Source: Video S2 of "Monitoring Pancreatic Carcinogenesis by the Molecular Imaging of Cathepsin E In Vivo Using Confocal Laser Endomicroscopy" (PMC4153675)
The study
The authors place the carcinogen DMBA in the pancreas of rats (male, SD) and image the tissue with a probe activated by the protease cathepsin E (CTSE), testing whether this can be used to follow the development of pancreatic lesions.

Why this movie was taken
It belongs to a series of six videos, from normal pancreas to 150 days after DMBA placement; this one is day 30. A handheld confocal endomicroscopy probe was put through a small abdominal incision onto the pancreas of a deeply anaesthetised living rat, 72 h after intravenous injection of the CTSE probe. The probe carries quenched fluorescein, which fluoresces once CTSE cuts its peptide (excitation 488 nm, collection 505–585 nm). The signal appears blue-violet; the colour scale is not explained. Single panel. The printed clock runs from 0 to 5 s. Scale bar 20 µm. The handheld probe can scan the surface and deeper layers.

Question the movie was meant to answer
Is there CTSE probe signal in the pancreas 30 days after DMBA placement, and how is it distributed?

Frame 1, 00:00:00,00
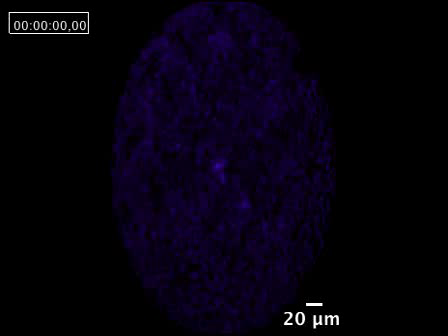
The tissue is the pancreas of a living rat, 30 days after DMBA was placed in it. A normal rat pancreas is mostly acini, clusters of enzyme-secreting cells draining into small ducts, with islets, capillaries and thin stroma between them. Cathepsin E is an intracellular aspartic protease, largely endosomal; other work finds only weak staining in non-cancerous human pancreas and more in carcinoma and its precursor lesions [PMC12650638]. DMBA forms DNA adducts and injures the gland: in another study of the same rat strain, pancreatitis came first, duct-like precursor lesions were found at two weeks and many rats had carcinoma by one month [PMC3871567]. Fluorescein lights up where cathepsin E has cut the probe, so the signal reports product accumulated over 72 hours, and a five-second scan samples where it lies rather than following cleavage.

At this moment the optical section catches little clearly focal signal. A faint, grainy signal fills the field, with one brighter focus near the centre, roughly 15 µm across, and a weaker one about 60 µm away. These are cell-sized, so they could be single cells or small groups with more cathepsin E activity, perhaps early altered epithelium or infiltrating immune cells; macrophages and dendritic cells express the enzyme [PMC5331043]. The diffuse level may be low cleavage, but tissue autofluorescence or the instrument could also produce it. No acini or ducts can be resolved, so the cell type stays open.

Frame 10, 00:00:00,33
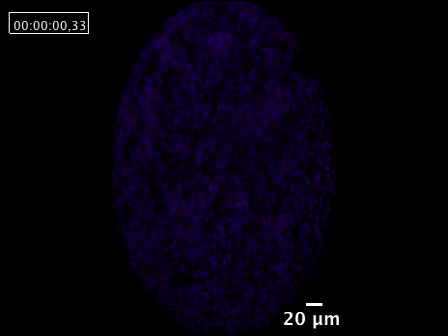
The activated probe has probably left the optical section rather than been lost from the tissue. The brighter focus holds its place through 0.08 s, then is gone by 0.16 s, and the weaker one fades with it to a trace; neither is seen to slide sideways. Cathepsin E cannot undo a cut, and clearing released fluorescein from a cell in under a tenth of a second is implausible. Breathing, heartbeat or a small movement of the handheld probe could shift these cells in depth. A labelled blood-borne cell passing through a capillary is possible, but the paired dimming and lack of visible travel make it less likely.

The diffuse signal persists at a similar level, and its broad pattern stays largely in place while the foci vanish. This weakens the case that it reports cleavage in particular cells; out-of-focus light, autofluorescence or instrument background could all contribute.

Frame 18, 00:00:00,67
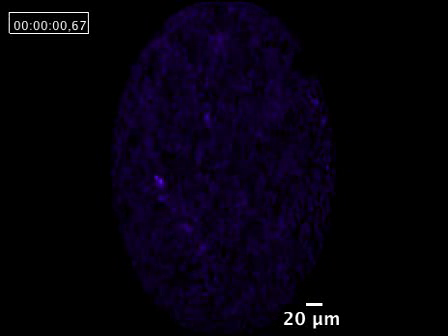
Cells or small cell groups holding activated probe are probably coming into the optical section as the pancreas shifts in depth against the handheld probe. Two faint foci show by 0.50 s. A brighter one joins them at 0.59 s, and by 0.67 s it has strengthened and has a weaker neighbour, while another focus has appeared about 95 µm away. New cleavage could hardly light up such scattered sites within 0.2 s; the fluorescein was most likely already there from the preceding 72 hours.

The clearest foci, each roughly 10–15 µm, form a loose line nearly 100 µm long. They could follow a small duct, a capillary or a septum carrying immune cells, but no wall or lumen is visible. Whether they include the earlier pair cannot be told. Activated probe therefore looks sparse and focal, though my first note's impression of how little there was depended on the depth sampled.

The diffuse pattern barely changes as the foci arrive, which further favours a background contribution over local cathepsin E activity.

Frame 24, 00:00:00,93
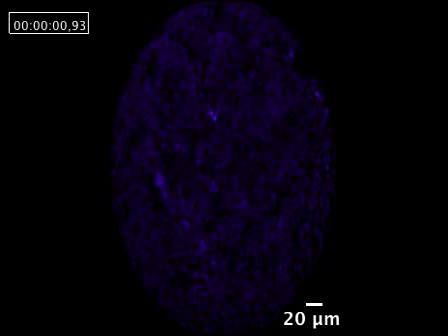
Cells holding activated probe stay lodged in the pancreas while the optical section probably moves slightly through them. The main foci stay within about 8 µm of their places for over a quarter of a second, which favours resident or tissue-lodged cells over cells carried in flowing blood. The focus that was brightest dims and softens, while the one about 95 µm away brightens. A spot only about 5 µm across at the field edge becomes the brightest of all at 0.76 s and has more than halved by 0.84 s. Cathepsin E activity is unlikely to change in opposite directions this fast; a small shift or tilt, with cells at different depths, explains it more simply.

The brightening focus now breaks into two or three spots a few micrometres across. Clustered endosomes or lysosomes containing cleaved probe could look like this, as could several small cells packed together, but image compression limits that reading. The dimming focus and its neighbour blend into a streak about 30 µm long, roughly following the line of foci. This modestly supports an elongated structure such as a duct, vessel or septum, though still without a visible wall or lumen.

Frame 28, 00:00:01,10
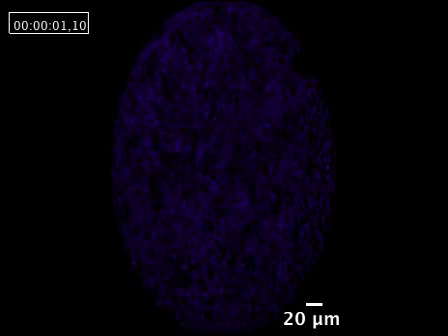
The pancreas has probably moved relative to the probe's focal plane again, taking its labelled cells out of view. Every clear focus, including the streak, the spotted focus and two near the field edge, disappears between 0.93 and 1.01 s and is still absent at 1.10 s. These sites span roughly 250 µm, and none visibly slides sideways, so a shared change in depth or probe contact fits better than separate cells losing fluorescein or leaving in blood.

This second loss comes about 0.85 s after the first. Anaesthetised rats often breathe about once a second, while their hearts beat several times faster, so breathing is a plausible driver; two losses cannot establish a rhythm, and hand movement remains possible.

The diffuse pattern largely stays put, again favouring background over local cleavage. The streak's disappearance adds little evidence for a duct or vessel, because unconnected cells would vanish together too.

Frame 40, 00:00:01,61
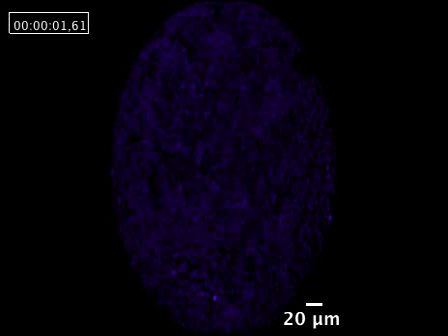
Another few sites holding activated probe are probably entering the optical section as the pancreas shifts back against the handheld probe. Two foci appear by 1.35 s, one at the field edge; a third emerges by 1.44 s about 60 µm from the other, peaks at 1.52 s and dims by 1.61 s as the first two weaken. None visibly travels, so freely flowing blood cells are unlikely. The staggered timing suggests different depths or a tilting tissue surface, since fluorescein already released by cathepsin E should not rise and fall this fast.

The brightest spot is only about 4–7 µm across, smaller than the earlier foci. It could be clustered endosomes, a small cell or the edge of a larger cell grazing the section.

Foci return about 0.85 s after their first return, matching the interval between losses, which strengthens breathing as the driver. Yet the earlier streak has not reappeared, so the section may not have returned to the same tissue.

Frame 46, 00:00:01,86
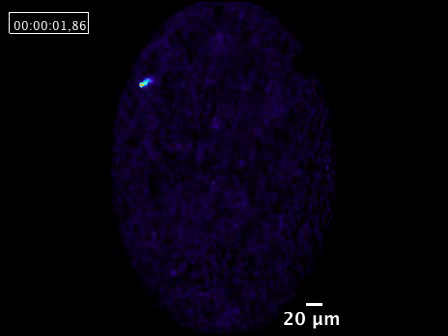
A cell or compact cell group rich in activated probe has probably come into the optical section as the pancreas moved or tilted slightly. Of the small foci, the one at the field edge is gone and the brightest is fading by 1.69 s, but the third keeps its place and brightness through 1.86 s, so the section has not left this tissue. By 1.78 s a far stronger focus, about 10 µm across, appears at the field's margin where nothing stood out before, and by 1.86 s it is brighter and about 20 µm long. Cathepsin E could hardly generate that much free fluorescein in 0.1 s. A faint focus emerges near mid-field over the same steps.

The brightest point of the strong focus now lies at one end, 8–9 µm from its first position, while the part seen first stays lit. A tilted cell, neighbouring cells or packed endosomes may therefore be coming into focus in turn. A labelled cell squeezing through a capillary would also look elongated, and this stepwise change makes that harder to dismiss than for the earlier foci. Highly autofluorescent material remains possible.

The contrast with its weak neighbours may reflect uneven accumulation of cleaved probe between cells, but cells lying at different depths would look unequal too.

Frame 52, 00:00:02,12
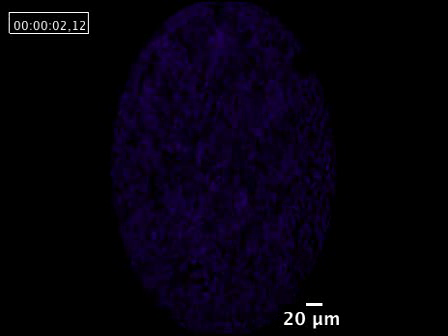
The strongly labelled cell or compact group stays lodged in the pancreas for about a quarter of a second, then probably leaves the optical section as tissue and probe move apart in depth. Its bent outline, about 20 µm long, holds its place from 1.86 to 2.03 s and then vanishes by 2.12 s without visible travel. This makes passage through a capillary less likely than my last note allowed, though a cell that stalled and then left between frames remains possible.

Before the loss, the brighter end dims until the two lobes are more nearly equal. A slight focal shift across neighbouring cells, or across vesicle clusters holding cleaved probe, would explain that; photobleaching could contribute to the dimming but hardly to the abrupt loss.

The weak small focus that had persisted since 1.35 s dims by 2.03 s and disappears at the same step, over 200 µm from the strong one, which again points to one movement of the tissue rather than separate events in cells. Complete losses have now come at 0.16, 1.01 and 2.12 s, so the spacing is 0.85 and then 1.1 s: compatible with breathing that is slightly irregular, or with added hand movement. The diffuse background remains, again separable from the focal signal.

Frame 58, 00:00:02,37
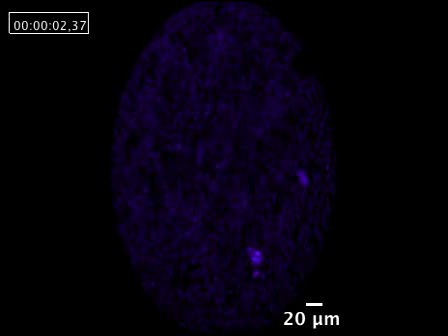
At least two sites holding activated probe are probably coming back into the optical section as the pancreas shifts against the handheld probe. None stands out at 2.20 s. A faint pair appears at 2.29 s and strengthens sharply by 2.37 s, when another focus, about 10 by 18 µm, appears roughly 110 µm away. The pair keeps its spacing of about 20 µm as it brightens, which suggests cells lodged in tissue rather than drifting in blood. Fresh cathepsin E cleavage remains far too slow to explain the change.

The pair's larger member, 15–20 µm across, contains brighter spots a few micrometres wide. They could be endosomes loaded with cleaved probe or several small cells packed together.

This return comes about 0.9 s after the one at 1.35 s, which itself followed the first by 0.85 s. Breathing therefore remains the likeliest driver. The foci are not in the places or arrangement of the two earlier returns, so a different patch or depth of tissue has probably come under the probe, through hand movement or slow slipping of the organ.

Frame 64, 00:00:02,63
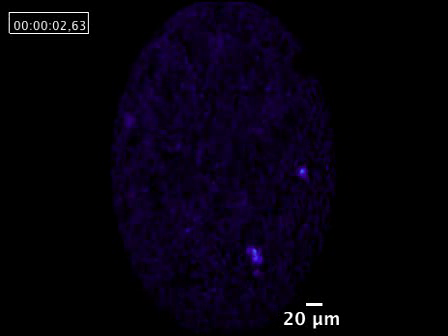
Cells holding activated probe stay lodged in the pancreas for at least a third of a second, while the optical section probably moves slowly through them and then more sharply. The larger member of the pair keeps its place as its inner spots brighten and rearrange from 2.37 to 2.63 s. Endosomes typically travel about 1 µm per second, so they could hardly rearrange this much by transport; different vesicles or neighbouring cells coming into focus fits better. Its smaller neighbour dims meanwhile, again pointing to different depths.

The elongated focus changes little until 2.54 s, then by 2.63 s becomes compact and brighter, its peak 8–9 µm nearer one end. Its earlier length may therefore not be one cell's shape: it could be a cell with cleaved probe packed at one side, or two adjoining cells.

A faint focus also appears over 200 µm away, at the opposite field margin. Activated probe still looks sparse and uneven, with no duct or acinus outlined to identify the cells.

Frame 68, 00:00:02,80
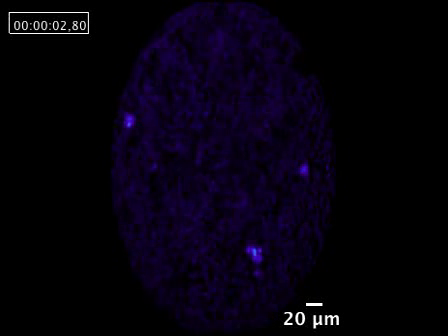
The pancreas probably tilts slightly against the probe, bringing one lodged site of activated probe into focus as another starts to leave. The faint focus at the field margin is little changed at 2.71 s, then brightens sharply by 2.80 s in the same place, resolving into a body about 12 by 18 µm with two brighter spots. Over the same step the compact focus more than 200 µm away dims and its peak shifts about 3 µm, while the pair changes little. A small weak focus also appears about 65 µm from the margin body. A uniform depth shift could also do this if the cells lie at different depths.

The faint focus was therefore probably a labelled cell or small group just outside the section. Brightness here depends strongly on depth, so differences between foci cannot be read as differences in accumulated probe.

The pair has now held its place for over 0.4 s, again favouring tissue-lodged cells, whether altered epithelium or immune cells.

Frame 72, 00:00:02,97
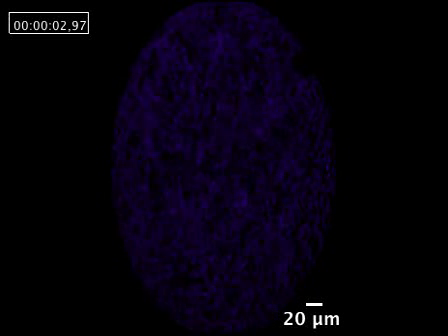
Lodged cells holding activated probe probably leave the optical section in sequence, then all together, as the pancreas moves in depth against the probe. The focus at the field margin collapses to a trace by 2.88 s, just after brightening, while the pair dims but keeps its place and the compact focus narrows to a small bright spot. By 2.97 s every focus is gone. Cells at different depths, or a tilt before the larger movement, would explain this order; cleared fluorescein or bleaching would not act so abruptly.

The brightest spot in the pair's larger member jumps about 10 µm within a nearly fixed outline, back toward the pattern this cell or cluster showed when it entered at 2.37 s. The compact focus likewise returns to its look at 2.63 s. The section therefore seems to pass back out through the levels it came in by, and the spots belong to different depths of the same bodies rather than to vesicles moving about.

This loss follows the last by 0.85 s. Complete losses now fall near 0.16, 1.01, 2.12 and 2.97 s, a rough rhythm that suits breathing. The diffuse background again remains.

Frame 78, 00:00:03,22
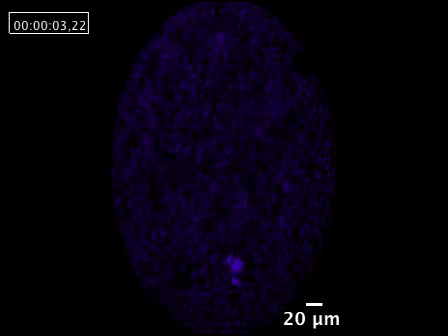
The pancreas has probably swung back to nearly the depth it occupied one cycle ago, bringing the same lodged cells into view, but it has also slid sideways under the probe. No focus stands out at 3.05 s. At 3.14 s a pair about 20 µm apart appears, its larger member 15–20 µm across; by 3.22 s that member is brighter and a fainter focus joins about 110–120 µm away. These sizes and spacings match the group that emerged from 2.29 to 2.37 s, and the pair and the fainter focus are both displaced about 25 µm in the same direction, so these are most likely the same cells or cell clusters. Blood-borne cells would hardly return in that arrangement, which is so far the strongest evidence that the activated probe is held in tissue.

The fine grain of the diffuse signal does not share that 25 µm displacement; it stays in register with the field. Most of that texture therefore belongs to the optics or the recording, not to pancreatic cells.

The return follows the last by 0.85 s, about 70 cycles a minute, a plausible breathing rate for an anaesthetised rat. The larger member brightens while its neighbour hardly does, again suggesting different depths. Whether these cells are altered epithelium or immune cells remains unresolved.

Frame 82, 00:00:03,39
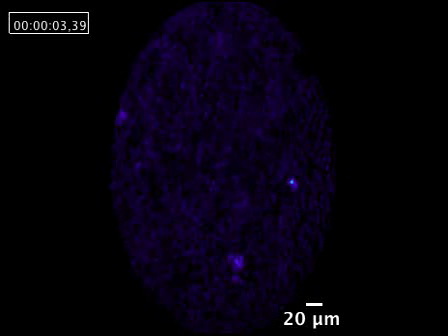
The pancreas is probably retracing last cycle's movement, so the same lodged cells come into focus in nearly the same order: first the pair, then the compact focus about 120 µm away, then a body at the opposite field margin. The compact focus strengthens by 3.31 s and more sharply by 3.39 s, when the margin focus appears over 200 µm from it; the small weak focus about 65 µm from the margin body is back too, and the pair's smaller member dims as before. The five sites keep the layout they had at 2.80 s to within about 5 µm, once the whole group is shifted by about 18 µm and turned by about 5°. That is strong support for tissue-held cells at different depths, and it means the organ or the handheld probe has slid and rotated slightly as well as moved in depth. The last two arrive about 0.76 s after their 2.63 s counterparts, so the movement does not repeat exactly.

The compact focus now peaks in a spot about 4 µm across, shifted about 6 µm since 3.31 s, with a dimmer tail. Last cycle's similar change suggests one part of this cell or cluster holds more signal, perhaps packed endosomes with cleaved probe; autofluorescent granules, such as lipofuscin in a macrophage, remain possible.

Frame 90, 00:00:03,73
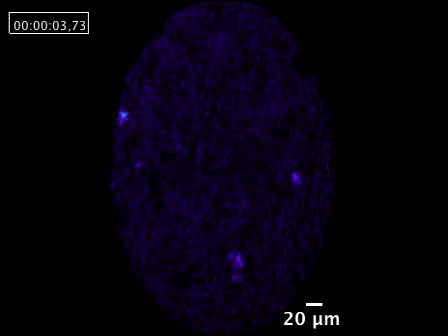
The pancreas probably settles into the quieter part of a breath, holding the lodged cells near one depth after a quick final shift. The compact focus dims by 3.48 s, and by 3.56 s it has become an oblong body with its peak roughly 5 µm away, just as the margin focus brightens sharply. Opposite changes over 200 µm apart again fit tilt or cells at different depths, not new cleavage by cathepsin E. The arrangement then changes little through 3.73 s. Last cycle the margin focus was bright at only one time point, so the movement varies. Brief losses separated by longer stays in view would suit short inspirations with a slower expiratory phase, though the slow drift could also be the hand.

The margin focus, about 12 by 20 µm, now looks triangular with short projections. A macrophage or dendritic cell, types known to express cathepsin E [PMC5331043], could have this outline, but so could several packed epithelial cells at this resolution. The small, weak focus about 65 µm from it becomes clearer, and another faint spot shows at the field edge about 45 µm away on its opposite side, keeping the activated probe sparse and focal.

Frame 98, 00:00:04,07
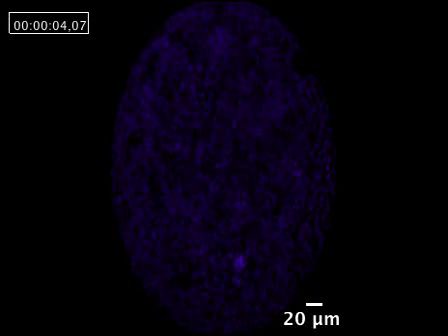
The pancreas probably rests at one depth for the quieter part of a breath, then moves abruptly and carries its lodged cells out of the optical section. From 3.73 to 3.99 s every focus stays within a few micrometres of its place, and the triangular one at the field margin stays as bright as before. By 4.07 s that focus is gone, the compact one is a trace, and only the pair's larger member remains, dimmed. Steady brightness under continuous excitation argues against bleaching, and the sudden loss against clearance of fluorescein.

The pair was first to enter focus in this cycle and is last to leave, while the margin focus came last and goes first. Cells at different depths, crossed by a movement that reverses, would give this mirrored order.

The loss is still incomplete 1.1 s after the last complete one. Complete losses have so far been 0.85 to 1.1 s apart, so the rhythm is uneven and averages nearer 1 s than 0.85 s, about 60 cycles a minute, still plausible for breathing under deep anaesthesia.

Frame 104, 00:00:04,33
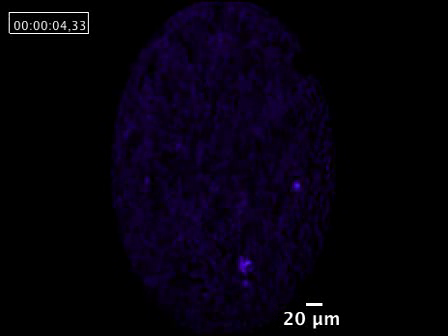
The pancreas probably completes another breath and swings back to nearly its earlier depth, returning the same lodged cells to the optical section. The last dim member of the pair disappears by 4.16 s, about 1.2 s after the previous complete loss, but the pair is back by 4.24 s, and by 4.33 s the compact focus again lies about 115 µm away. This third appearance of the same spacing makes tissue-held activated probe more secure, although stable autofluorescent cells would also return this way.

The larger member reappears about 8 µm from where it dimmed, then brightens and resolves into several spots, and the compact focus returns about 12 µm from its place at 3.99 s, so the tissue probably shifts sideways as well as in depth. The compact focus is bright almost at once and about 10 µm across, rather than elongated as in an earlier cycle, so its outline depends on depth and is a poor guide to cell type.

The view is empty at only one time point, against two to four in earlier cycles, so the depth of the stroke or the hand's pressure varies from breath to breath.

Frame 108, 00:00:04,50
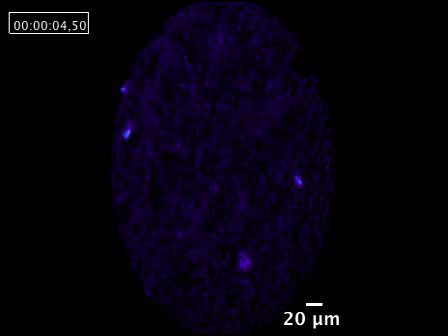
The pancreas probably continues the same stroke through another breath, bringing its lodged cells into focus in the now familiar order. After the pair and the compact focus, the body at the opposite field margin appears abruptly by 4.41 s, about 1 s after its last arrival, which supports a breathing interval of roughly 1 s. The layout again matches that of 2.80 s to within about 6 µm after a small shift and turn. Meanwhile the pair's smaller member fades by 4.50 s and the larger one loses its separate spots, as expected if these cells lie at a different depth.

The compact focus lengthens and its peak moves about 5 µm, while the margin body and the larger member shift only slightly. Unequal shifts suggest different parts of these cells entering focus, a slight turn of the tissue, or local stretching of the soft gland.

A small bright focus also emerges at the field edge about 50 µm from the margin body. It is not the weak neighbour seen last breath, which lies on the margin body's other side and shows faintly there at 4.41 s. Its place fits the faint edge spot of 3.73 s, now better focused, so it need not mean new cathepsin E activity.

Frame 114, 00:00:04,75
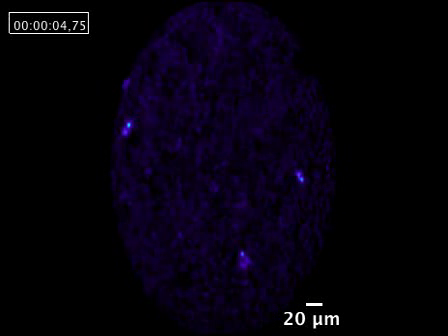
The pancreas probably keeps its lodged cells near one depth during the quieter part of the breath, then a small shift brings different parts of them into focus. All foci hold steady through 4.58 s, then three sites change over the next two time points. By 4.66 s the pair's larger member gains a bright spot about 4 µm across at its edge. By 4.75 s the margin body splits into two spots about 10 µm apart, one near the old peak, and the compact focus into two about 7 µm apart. Vesicle transport or new cathepsin E cleavage could hardly do this so fast.

Spots this small suggest that activated probe is concentrated in clusters of endosomes or lysosomes, though autofluorescent granules or neighbouring small cells remain possible. The small focus near the margin body dims meanwhile, so not every site lies at the same depth.

The margin body now looks two-lobed rather than triangular, so the outline I linked to a macrophage or dendritic cell at 3.73 s says little about cell type.

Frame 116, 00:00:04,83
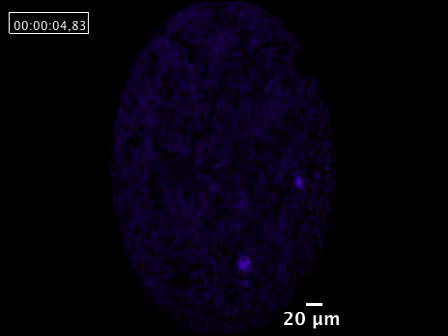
The pancreas probably starts its next breathing stroke, carrying the lodged cells out of the optical section in the order seen at 4.07 s. Between 4.75 and 4.83 s the margin body and its small neighbour vanish, the compact focus merges into one dim body, and the pair's larger member loses its edge spot but stays visible, with nearly the outline it had on the way in at 4.33 s. A repeated exit order and a retraced outline strengthen the case for cells fixed at different depths; fluorescein clearance or cell movement would hardly repeat them.

This stage comes about 0.76 s after its last occurrence, continuing a rough alternation of shorter and longer intervals. Breathing remains the likely driver, but the handheld probe may add to it.

Several very weak spots among the main foci fade too. They come and go with the bright sites, so they are probably weakly labelled or barely focused cells. The broad diffuse signal behaves differently: it keeps its level and its grain stays fixed to the field while the tissue slides beneath, so most of its texture is not from these cells. The cells' identity remains unresolved.

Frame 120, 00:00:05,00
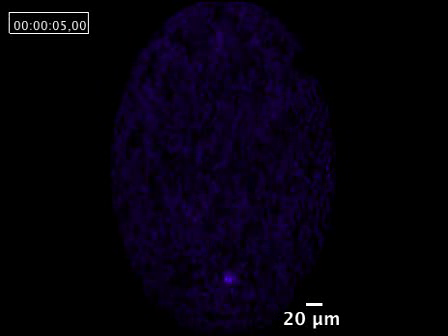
The pancreas probably completes the outward stroke of this breath, taking the familiar lodged cells out of the optical section. By 4.92 s the compact focus is only a trace, while the pair's larger member sharpens into a curved cluster of spots. It showed much the same hooked outline on entering between 4.24 and 4.33 s, and the smaller member is clear again as it was then, so the section seems to pass back out through the same levels of these cells. By 5.00 s both members have gone from their places, 0.84 s after the last complete loss, in the same overall order.

One focus about 15 µm across now lies roughly 20–25 µm from the pair's former sites. It could be a different labelled cell at this depth or the larger member carried sideways between time points; the same group was displaced about as far between the cycles near 2.4 and 3.2 s, so a slide of this size is plausible.

Over these five seconds the day-30 tissue shows sparse focal signal, consistent with cathepsin E activity in scattered, tissue-held cells. This movie alone cannot separate altered epithelium from immune cells, or exclude autofluorescence.

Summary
In other work, cathepsin E, a largely endosomal protease, is weak in non-cancerous pancreas and higher in carcinoma and its precursors [PMC12650638]. Here, cutting the probe frees fluorescein, so the signal reports product accumulated over 72 hours, not cleavage during these five seconds. At day 30 the living pancreas shows a few foci, mostly 10–20 µm across, on a diffuse signal that hardly changes.

The foci vanish together at about 0.16, 1.01, 2.12, 2.97 and 4.16 s. By 5.00 s one remains, displaced from the earlier sites. Uneven cycles of 0.85–1.2 s suit breathing that moves the tissue through the optical section, with hand movement added. In the series' normal pancreas a focus also brightens and fades, more regularly, about every 0.6 s, so such pulsing does not depend on DMBA. Foci differ between the first two returns (0.50–0.93 and 1.35–2.03 s). From 2.29 s, a pair, a compact focus about 120 µm away, a body at the opposite margin and its weak neighbour appear in three successive cycles. Their layout agrees within about 6 µm once the whole group is shifted by up to about 18 µm and turned by up to 5°. The pair leaves through much the same outlines as it entered. These are most likely tissue-held cells or clusters at different depths. No change in cathepsin E activity can be inferred.

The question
The movie answers partly. Signal consistent with activated probe is present at day 30, in sparse, cell-sized foci tens to more than 200 µm apart. The 2.80 s frame shows this well; 3.56–3.99 and 4.41–4.75 s confirm the arrangement. Frames at 0.00, 1.61, 4.07 and 5.00 s show how few foci are visible at other depths or positions, so one frame could mislead. The diffuse signal cannot be assigned to cathepsin E: its level is the same when the foci are absent, and its grain stays fixed to the field while the tissue slides, so its texture is mostly optics or recording. The normal pancreas in this series also shows one bright focus, roughly 8 by 11 µm, and a few faint ones; day 30 has more and brighter foci, but one short movie each, with an unexplained display scale, cannot establish an increase. Without an uncleavable probe, inhibitor or probe-free control, autofluorescence is not excluded. No duct, acinus or lesion is resolved. Another DMBA study in this rat strain found carcinoma in 12 of 15 rats at one month [PMC3871567], so sparse foci here may only mean that the probe sampled tissue away from a lesion.

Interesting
First, isolated, tissue-held foci (2.29–4.83 s) could be macrophages or dendritic cells, which express cathepsin E [PMC5331043], rather than altered epithelium. I am confident they are lodged in tissue, but not of their identity. The imaged site could be marked, sectioned and stained for cathepsin E, CD68, MHC class II and cytokeratin 19.

Second, spots a few micrometres across inside foci (2.63, 3.39 and 4.66–4.75 s) may be clusters of endosomes or lysosomes holding cleaved probe. Confidence is low to moderate, since lipofuscin, small cells and compression remain possible. High-resolution imaging with LAMP1 and cathepsin E staining, plus spectral imaging and an uncleavable probe, would test this.

Third, foci lining up over nearly 100 µm (0.67–0.93 s) may follow a duct, vessel or septum, suggesting that labelled cells gather along one. Confidence is low, because the line was seen in one cycle without a wall or lumen. A vascular dye, a stabilised or breath-gated depth stack and later cytokeratin 19 staining could distinguish these from chance alignment.

